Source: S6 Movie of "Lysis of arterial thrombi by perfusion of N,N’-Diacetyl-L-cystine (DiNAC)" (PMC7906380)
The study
The authors form platelet-rich "white" thrombi from pig whole blood in a narrowed glass tube under arterial flow, then perfuse known and candidate clot-dissolving agents and compare what each does to the thrombus.

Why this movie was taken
It is the abciximab test. Abciximab is an antibody that blocks the platelet receptor glycoprotein IIb/IIIa. Lightly heparinised pig blood is pushed by a syringe pump through a glass capillary (inner diameter 1.5 mm, 60-80% stenosis by diameter, coated at the stenosis with fibrillar collagen; initial wall shear rate 3,500 per s) until upstream pressure has risen by 30 mmHg. The blood is then replaced by abciximab, 35 µg/mL in saline buffer (PBS), at 1 ml/min for one hour. Single colour view through a dissecting microscope, from above; no fluorescent marker. Images were captured at 5 per second during treatment; the movie's playback speed, flow direction and scale bar are not given, and no clock is visible in the frames supplied.

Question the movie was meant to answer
What happens at the stenosis during blood perfusion, and does the thrombus area there change during abciximab perfusion?

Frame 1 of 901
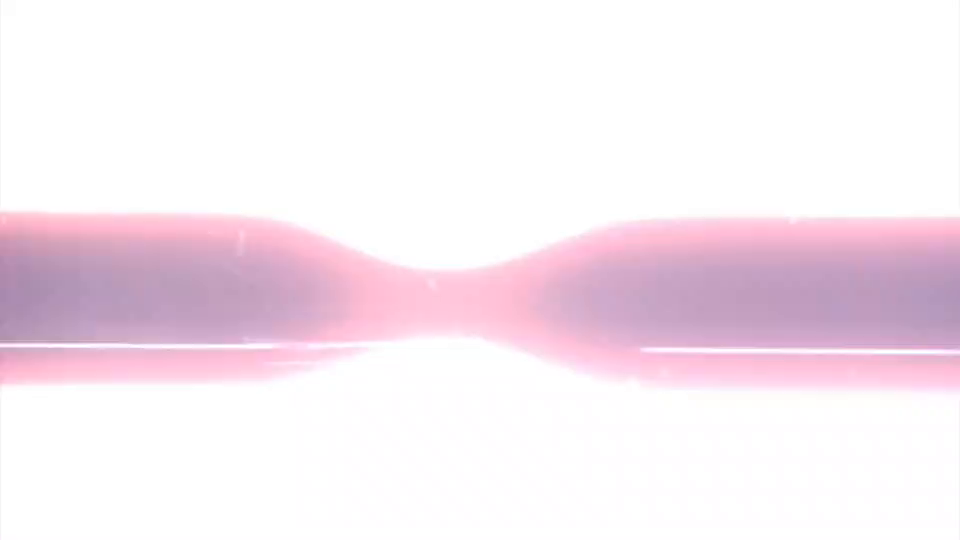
Whole pig blood fills the capillary, and red-cell haemoglobin supplies nearly all the contrast, so the lumen looks darkest where the blood column is deepest. At the narrowed throat the blood must speed up, raising shear at a wall coated with fibrillar collagen. From other work, plasma von Willebrand factor binds that collagen, unfolds under high shear and catches passing platelets through glycoprotein Ib. The captured platelets activate and switch on glycoprotein IIb/IIIa, which bridges neighbours through von Willebrand factor and fibrinogen. Repeated capture builds a platelet-rich "white" thrombus that excludes red cells and raises upstream pressure. Abciximab blocks IIb/IIIa, which should stop new bridges forming; the experiment asks whether it can also loosen bridges already made.

The system now appears to be at or near the start of blood perfusion. Blood reaches both walls of the throat with a smooth outline, and no discrete pale mass displaces it. The throat's paler tint probably reflects its shorter light path through blood rather than platelets, since it follows the taper on both sides. A first thin layer of adherent platelets could already be present but would be invisible here, and a single still cannot show flow or its direction.

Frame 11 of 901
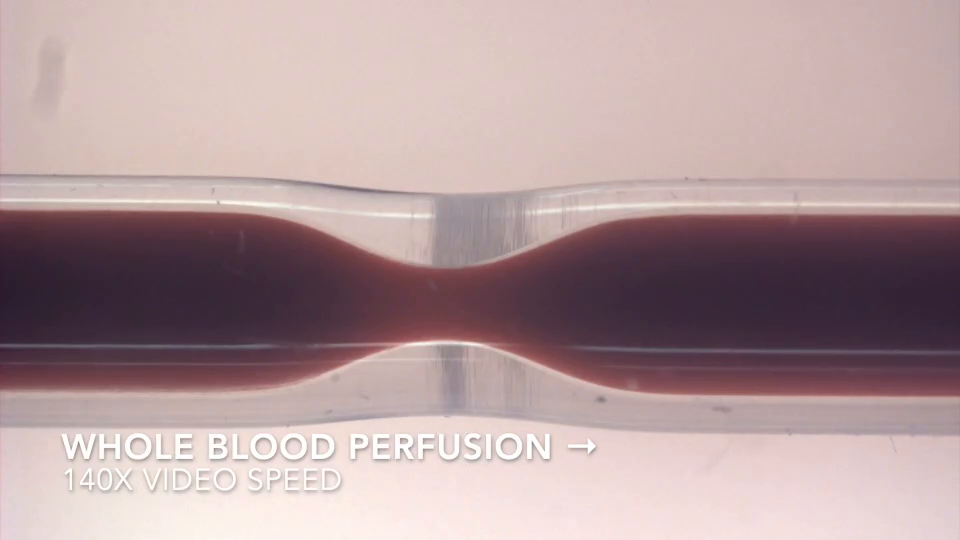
The stenosis is still in the earliest phase of whole-blood perfusion, with no visible thrombus. Blood fills the throat up to both walls, and its outline stays smooth and unchanged; the large change in brightness is camera exposure and a title fade, not a change in the blood. The caption now gives flow toward the arrow, so the left limb is upstream, and playback at 140 times real speed. The throat remains more translucent than the wide segments, which fits a thinner layer of haemoglobin. The grey striations beside it lie outside the blood column, in the glass, so they should not be read as platelets.

In other collagen-coated stenoses, there is a lag while von Willebrand factor and a first platelet layer cover the collagen, before aggregates grow rapidly on one another. That priming is probably under way here, below what this view can resolve.

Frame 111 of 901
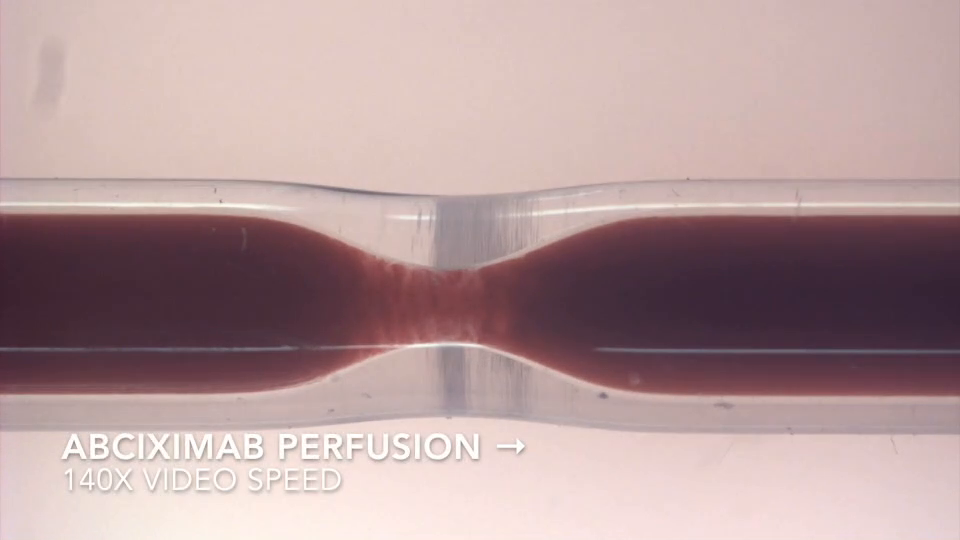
Platelets have now built a visible thrombus at the stenosis. After the lag, faint pale patches appeared along both walls of the throat, then brightened and multiplied into ragged bands lying across the flow, inside the blood column. Their gradual appearance rules out fixed marks in the glass; they fit platelet masses displacing red cells. Growth covers the throat and extends up the converging, upstream side, with less on the diverging side. Accelerating, high-shear flow there probably stretches von Willebrand factor and speeds platelet capture, with each aggregate catching the next through glycoprotein Ib and IIb/IIIa. Red blood still fills the space between the bands, so the lumen is probably narrowed rather than sealed.

The caption has just switched to abciximab, and the upstream limb is paler than the downstream one, which suggests incoming buffer is beginning to dilute the blood. The thrombus remains in place, but it is too early to judge any drug effect, and washout of red cells will itself change its contrast.

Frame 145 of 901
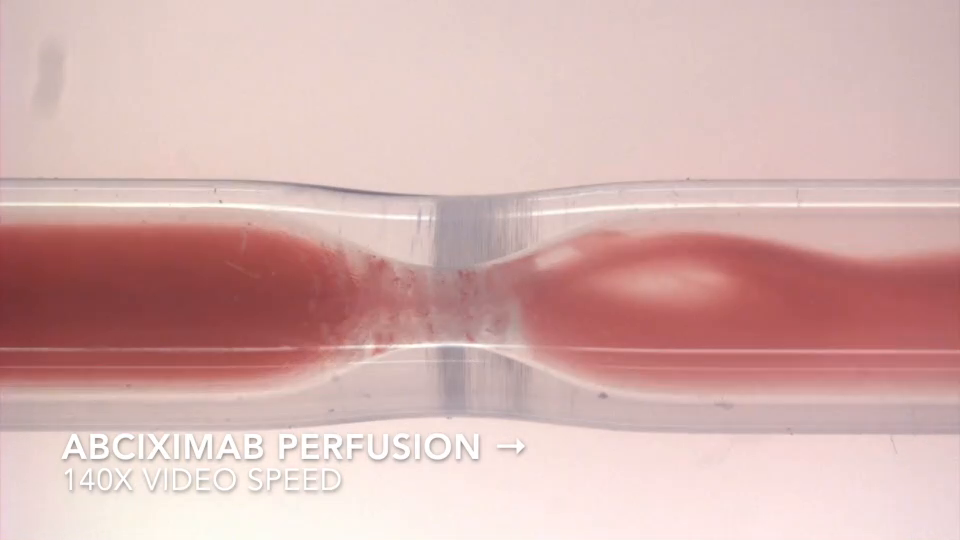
The buffer washes out most of the free blood and unveils a platelet thrombus that stays anchored in the stenosis. Pale masses fill the throat, reach up the upstream shoulder and form a smaller ragged lobe just beyond the throat, all flecked with red cells probably trapped between platelet aggregates. They show no clear shrinkage, so early abciximab exposure has not visibly loosened the existing bridges. Receptors already holding von Willebrand factor or fibrinogen may be hard to displace, and antibody may penetrate the packed mass slowly.

Downstream clears first, leaving one thin, curved stream of red cells, while a red band persists upstream. Red cells may be settling in the saline and collecting before the narrowing as clearer fluid passes; the stream's curve probably reflects the uneven channel. Red cells then pour through and refill the downstream limb around a paler pocket, perhaps a slow eddy. With the upstream limb also darkening, this looks like a late pulse of residual blood rather than thrombus breakup. The lumen is therefore still open.

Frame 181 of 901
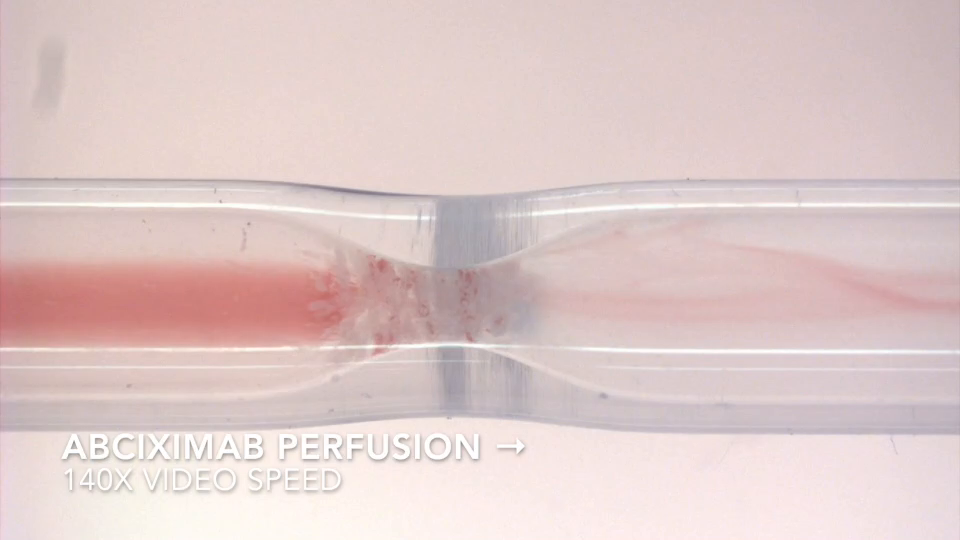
The platelet thrombus holds in place while buffer strips away the remaining loose red cells. Its pale, ragged fronds reach from the throat up the converging wall, and many of the trapped red flecks keep their positions. The fronds look sharper because less haemoglobin hides them, so this is unmasking rather than growth. No clear shrinkage or large breakaway piece appears. Abciximab should block free IIb/IIIa, but bridges already formed, along with von Willebrand factor's hold on collagen and glycoprotein Ib, probably keep the mass together.

Upstream, the red cells shrink steadily into a thinner central band. At 1 ml/min, suspended blood should cross this tube in seconds, so a band lasting roughly minutes favours the earlier idea of settling: seen from above, cells on the curved floor would form a central stripe. The thrombus probably dams this layer while clearer buffer passes over it. Thin, shifting strands downstream suggest that red cells still leak through, so the lumen remains open.

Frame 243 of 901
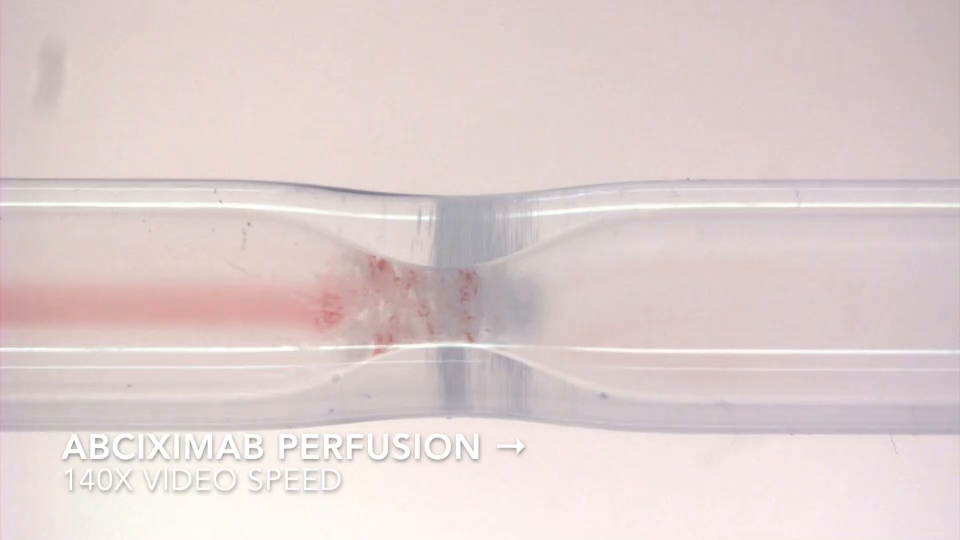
The platelet thrombus begins to lose its edges while its core stays anchored. The small flecked lobe just beyond the throat fades over roughly the last three minutes until only a trace of its red fleck remains, and the pale fronds along the upstream shoulder become fainter. Losing both the lobe's fleck and its outline suggests that weakly held outer aggregates came away, in pieces too small or fast to catch here; red cells leaving a still-present platelet mass could look similar. The flecks inside the throat hold their positions, so the packed aggregates there have not shifted. In the study's buffer-only run the flecks at the downstream edge persist, but one run of each cannot say whether abciximab made the difference. If the rest of the movie spans the full hour, this interval is about five minutes.

The upstream band of settled red cells narrows from about two fifths to a fifth of the lumen and pales, quickly at first and then more slowly. That supports a shrinking pool on the tube's curved floor, with buffer probably eroding its surface. Some red cells remain lodged among the leading fronds. Downstream, the lumen nearly clears, then a brief wisp appears along one wall before thinning to haze, so channels through or around the thrombus remain open.

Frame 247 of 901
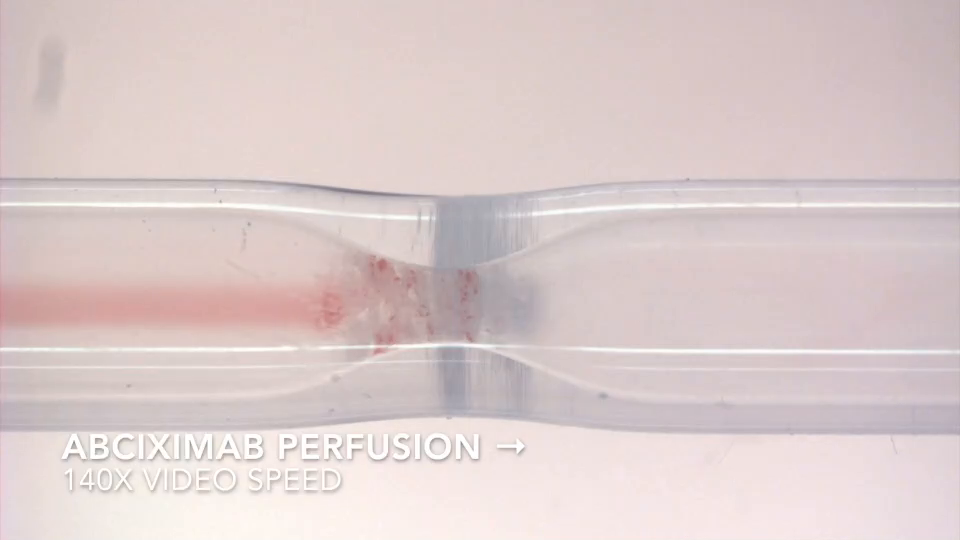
The platelet thrombus does not visibly change over this short interval, roughly 20 seconds if the movie spans about an hour. The trapped red-cell flecks keep their places along both throat walls and among the leading fronds, so the platelet aggregates holding them have neither shifted nor come apart. A momentary dimming affects the whole view, glass included, so it is not a change in the thrombus.

The faint red-cell haze downstream thins almost to nothing, while the settled band upstream keeps nearly the same width and still ends at the fronds. Buffer flow should sweep the downstream limb within seconds, so the haze probably cleared because few new cells were leaking past the thrombus. This fits the intermittent escape seen earlier: flow continues, but most of the settled cells stay behind. An interval this brief says little about whether abciximab can slowly loosen IIb/IIIa bridges.

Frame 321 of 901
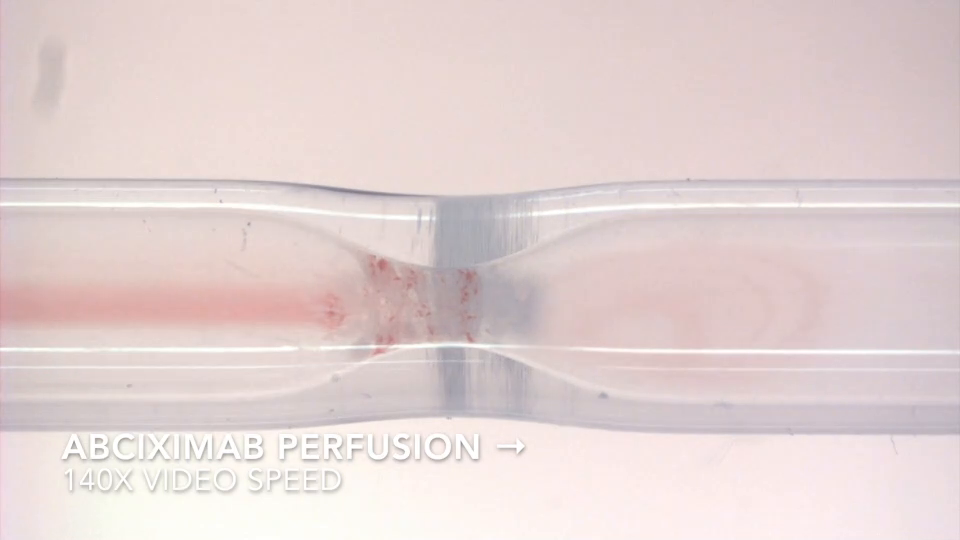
The thrombus core keeps its hold on the stenosis while its upstream edge is trimmed and red cells leak past in bursts. The ragged fronds on the upstream shoulder smooth into a cleaner border near the throat, and the knot of red cells among the leading fronds loses about a quarter of its red area. The red backdrop of the settled band hardly changes now, so fading contrast alone is a weaker explanation; loss of loosely attached platelets or compaction of the edge fits better, though neither is resolved. The last trace of the downstream lobe's red fleck also goes early in the interval. Flecks along both throat walls keep their places, so the core bridges still hold after roughly six more minutes of abciximab, judged from the stated playback speed.

Downstream, faint wisps appear along one wall and clear, and after a quiet spell a stronger cloud spreads into nested loops just beyond the throat. Such loops fit a jet from a remaining channel rolling into slow eddies where the tube widens, which would hold cells there longer than straight flow. The upstream band is the likely source, since the leaked material is haemoglobin-red and diffuse, with no pale fragments seen.

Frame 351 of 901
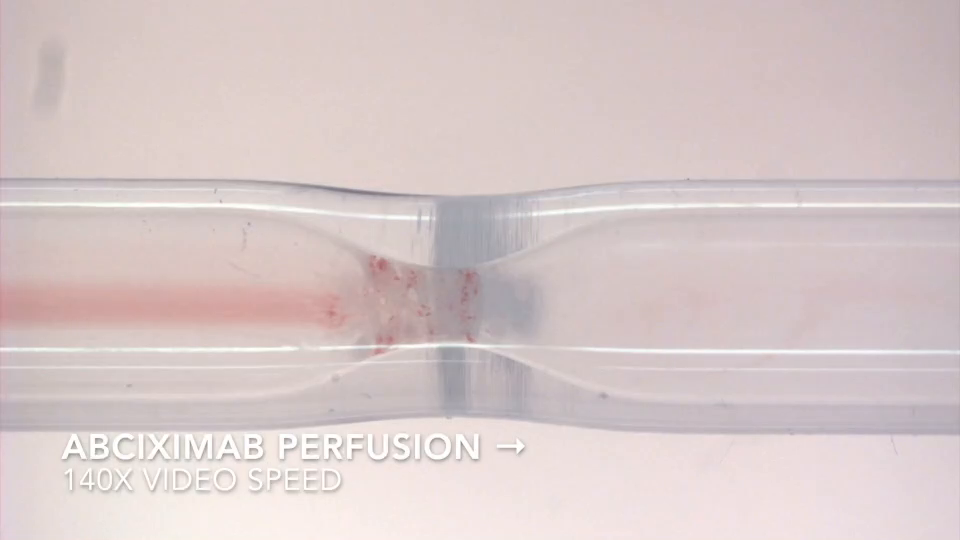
The thrombus core stays intact while its leading edge continues to thin and the settled red cells behind it feed another short leak. Over roughly two and a half minutes at the stated playback speed, the knot of red cells at the leading edge loses about another quarter of its red area, and pale streaks among the fronds beside it fade. The trapped flecks along both throat walls keep their places. Cells lodged loosely at the front are therefore leaving, or weak outer platelet aggregates are, while the packed aggregates in the throat show no loosening of established IIb/IIIa bridges.

Beyond the throat, the loops shift and wash out, the downstream limb nearly clears, and a second, fainter set of loops forms in about the same place before thinning to wisps. That recurrence fits jet flow through a surviving channel, with eddies where the tube widens. The pulsing probably comes from the settled layer eroding unevenly at the thrombus, though small pump fluctuations could do the same. Each burst removes little, since the upstream band barely changes.

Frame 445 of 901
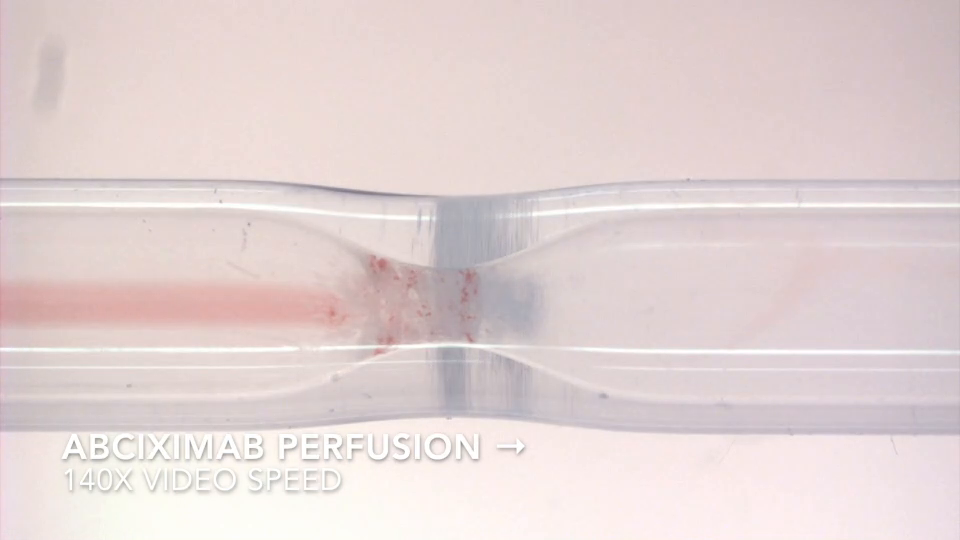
The thrombus core holds through roughly seven more minutes of abciximab, judged from the stated playback speed, but its leading knot of red cells dwindles until essentially one fleck stands out at the end of the settled band. Trapped flecks along both throat walls keep their places, and the upstream border stays smooth. Outer red cells, perhaps with weakly held platelets around them, are leaving the front of the thrombus while the packed part does not move. Abciximab may block unoccupied IIb/IIIa, but with fresh blood gone there are few new platelets to recruit, so the block alone would remove nothing.

Red cells leak past in repeated pulses. Loops form just beyond the throat and clear, a strand then lies well downstream for a few minutes, and later the loops return with a dense core before clearing again to a slanting strand. Since bulk flow should cross the limb in seconds, each pattern must be continuously fed or held in slow flow. The switch between loops and strand suggests that the outflow path or the supply of cells varies from minute to minute. The upstream band keeps its width and depth of tint, so each pulse costs it little.

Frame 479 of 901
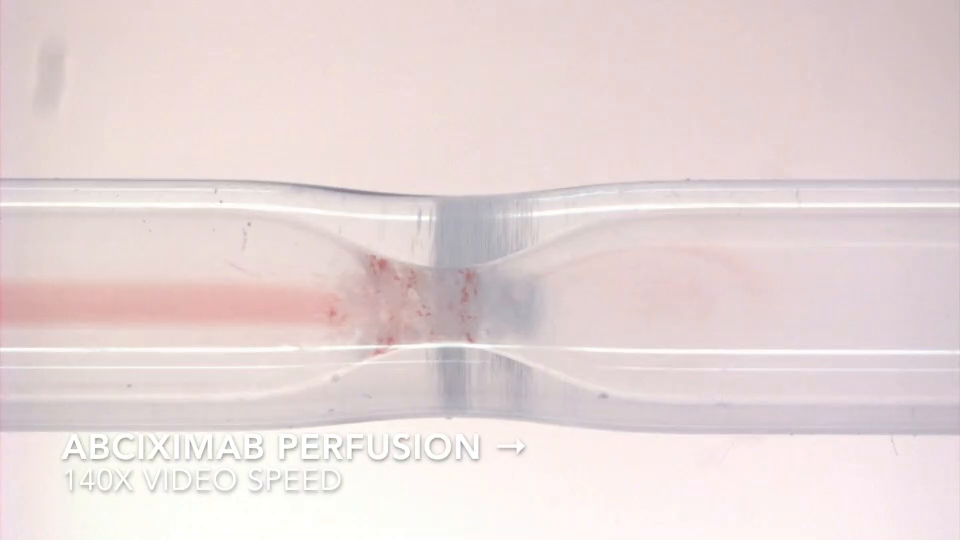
The core of the platelet thrombus withstands about two and a half more minutes of abciximab, judged from the stated playback speed. The trapped red-cell flecks along both throat walls and the one clear fleck left at the leading edge keep their places. Buffer pumped through the narrowed throat must still drag on these aggregates, so their bonds are holding under load. IIb/IIIa bridges that abciximab cannot displace, together with von Willebrand factor bound to glycoprotein Ib, could provide that strength.

Red cells continue to escape in small amounts. The far downstream strand flattens, then strengthens into a shallow S-curve. As it fades, a new streak leaves the throat along one wall and within about a minute arches into a faint loop around a hazy patch. That off-centre start suggests an eccentric channel beside the thrombus feeding a recirculating eddy. The settled band upstream keeps nearly the same width, so little is lost.

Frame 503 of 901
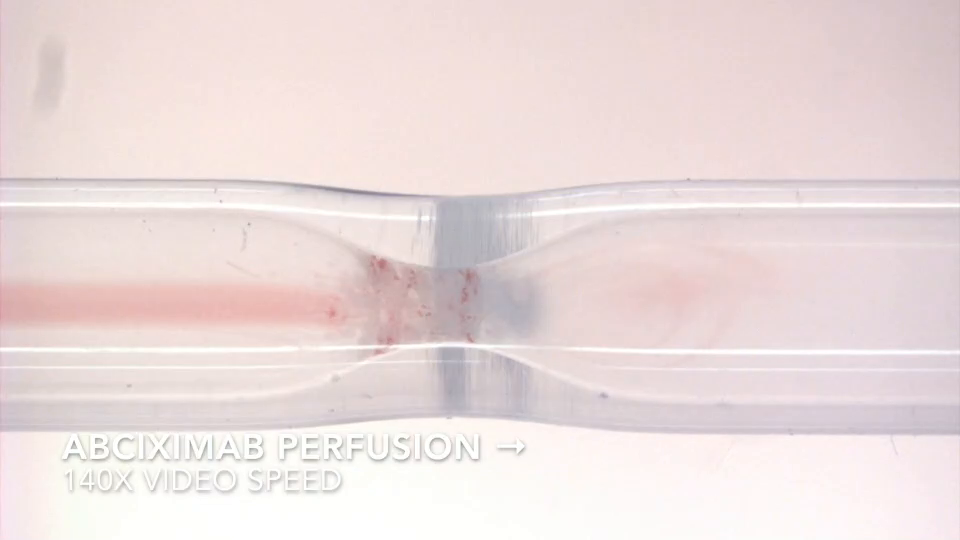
The core of the thrombus holds for just under two more minutes at the stated playback speed, while red cells slip past it in two further pulses. Trapped flecks along both throat walls and the remaining fleck at the leading edge keep their places, so the platelet aggregates around them show no sign of loosening under abciximab.

The faint loop beyond the throat strengthens into nested rings, then within about twenty seconds washes out to a single outer arc. Roughly a minute after that peak, new red cells sweep along the same wall, curl round the far end of the eddy and collect into a diffuse patch inside it. The repeated entry along one side supports an open channel lying off-centre beside the thrombus, with cells circling back where the tube widens. The rapid clearing between pulses suggests the eddy exchanges with the main flow and needs fresh supply to stay visible. The settled band upstream barely changes, so each pulse carries few cells, and no pale fragments accompany them.

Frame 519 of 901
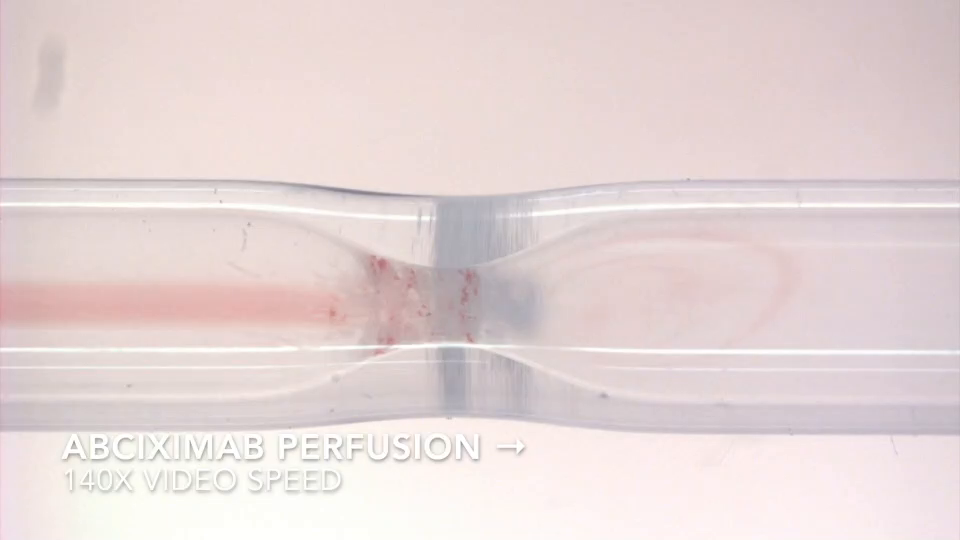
The core of the thrombus holds its place for a little over another minute at the stated playback speed, while escaping red cells again mark the flow beyond it. The trapped flecks along both throat walls and the remaining fleck at the leading edge do not move, and no pale fragment leaves, so the platelet aggregates here still show no loosening under abciximab.

Downstream, the diffuse patch inside the eddy disperses within about twenty seconds. Red cells then reappear as an arc at the eddy's far end, with faint, shifting inner loops, and by the end the outer loop is nearly complete. It turns back at roughly the same distance from the throat as before, although the far end shifts between pulses. The length of such an eddy depends on the jet feeding it, so this suggests, without proving, that the channel beside the thrombus has neither widened nor closed much. The settled band upstream keeps almost the same width, so the leak remains small.

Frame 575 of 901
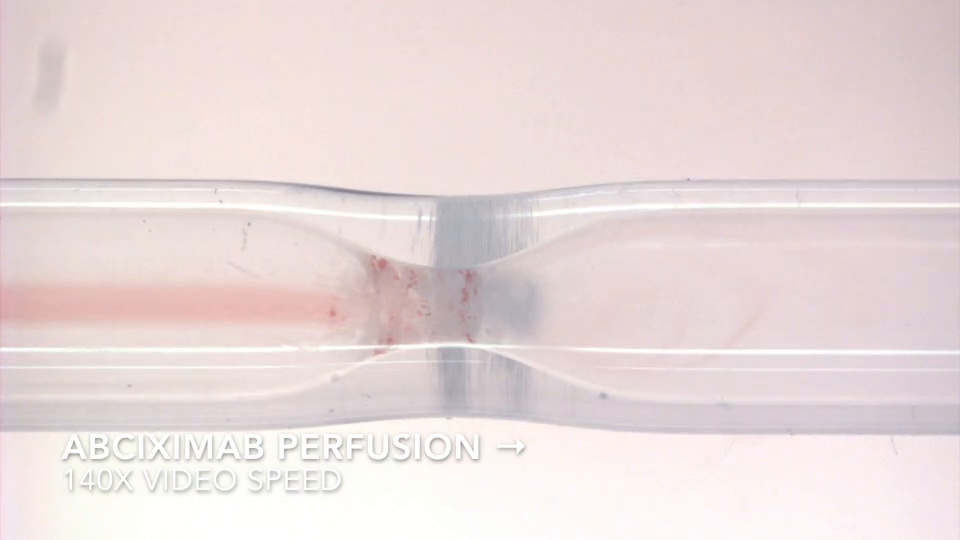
The core of the thrombus withstands roughly four more minutes of abciximab at the stated playback speed. The trapped red-cell flecks along both throat walls and the remaining fleck at the leading edge keep their places, and no pale fragment leaves. Nothing here reports how much IIb/IIIa the antibody occupies, so slow penetration or weaker binding to the pig receptor could contribute. Yet even full occupancy of free receptors could leave existing bridges, and von Willebrand factor held by glycoprotein Ib, in place.

Downstream, red cells wind inward, and the nested loops gather into a denser core. The core washes out within about a minute, and for about the next minute the eddy stands nearly empty while the escaping cells form a strand farther downstream. An arc at the eddy's far end with faint inner loops then returns, and only a slanting wisp remains at the end. This switching shows that the loops come and go while the thrombus itself looks the same, so the visible pattern depends on how many cells leak and where, and is a loose guide to channel size. The settled upstream band barely changes, so the leak stays small.

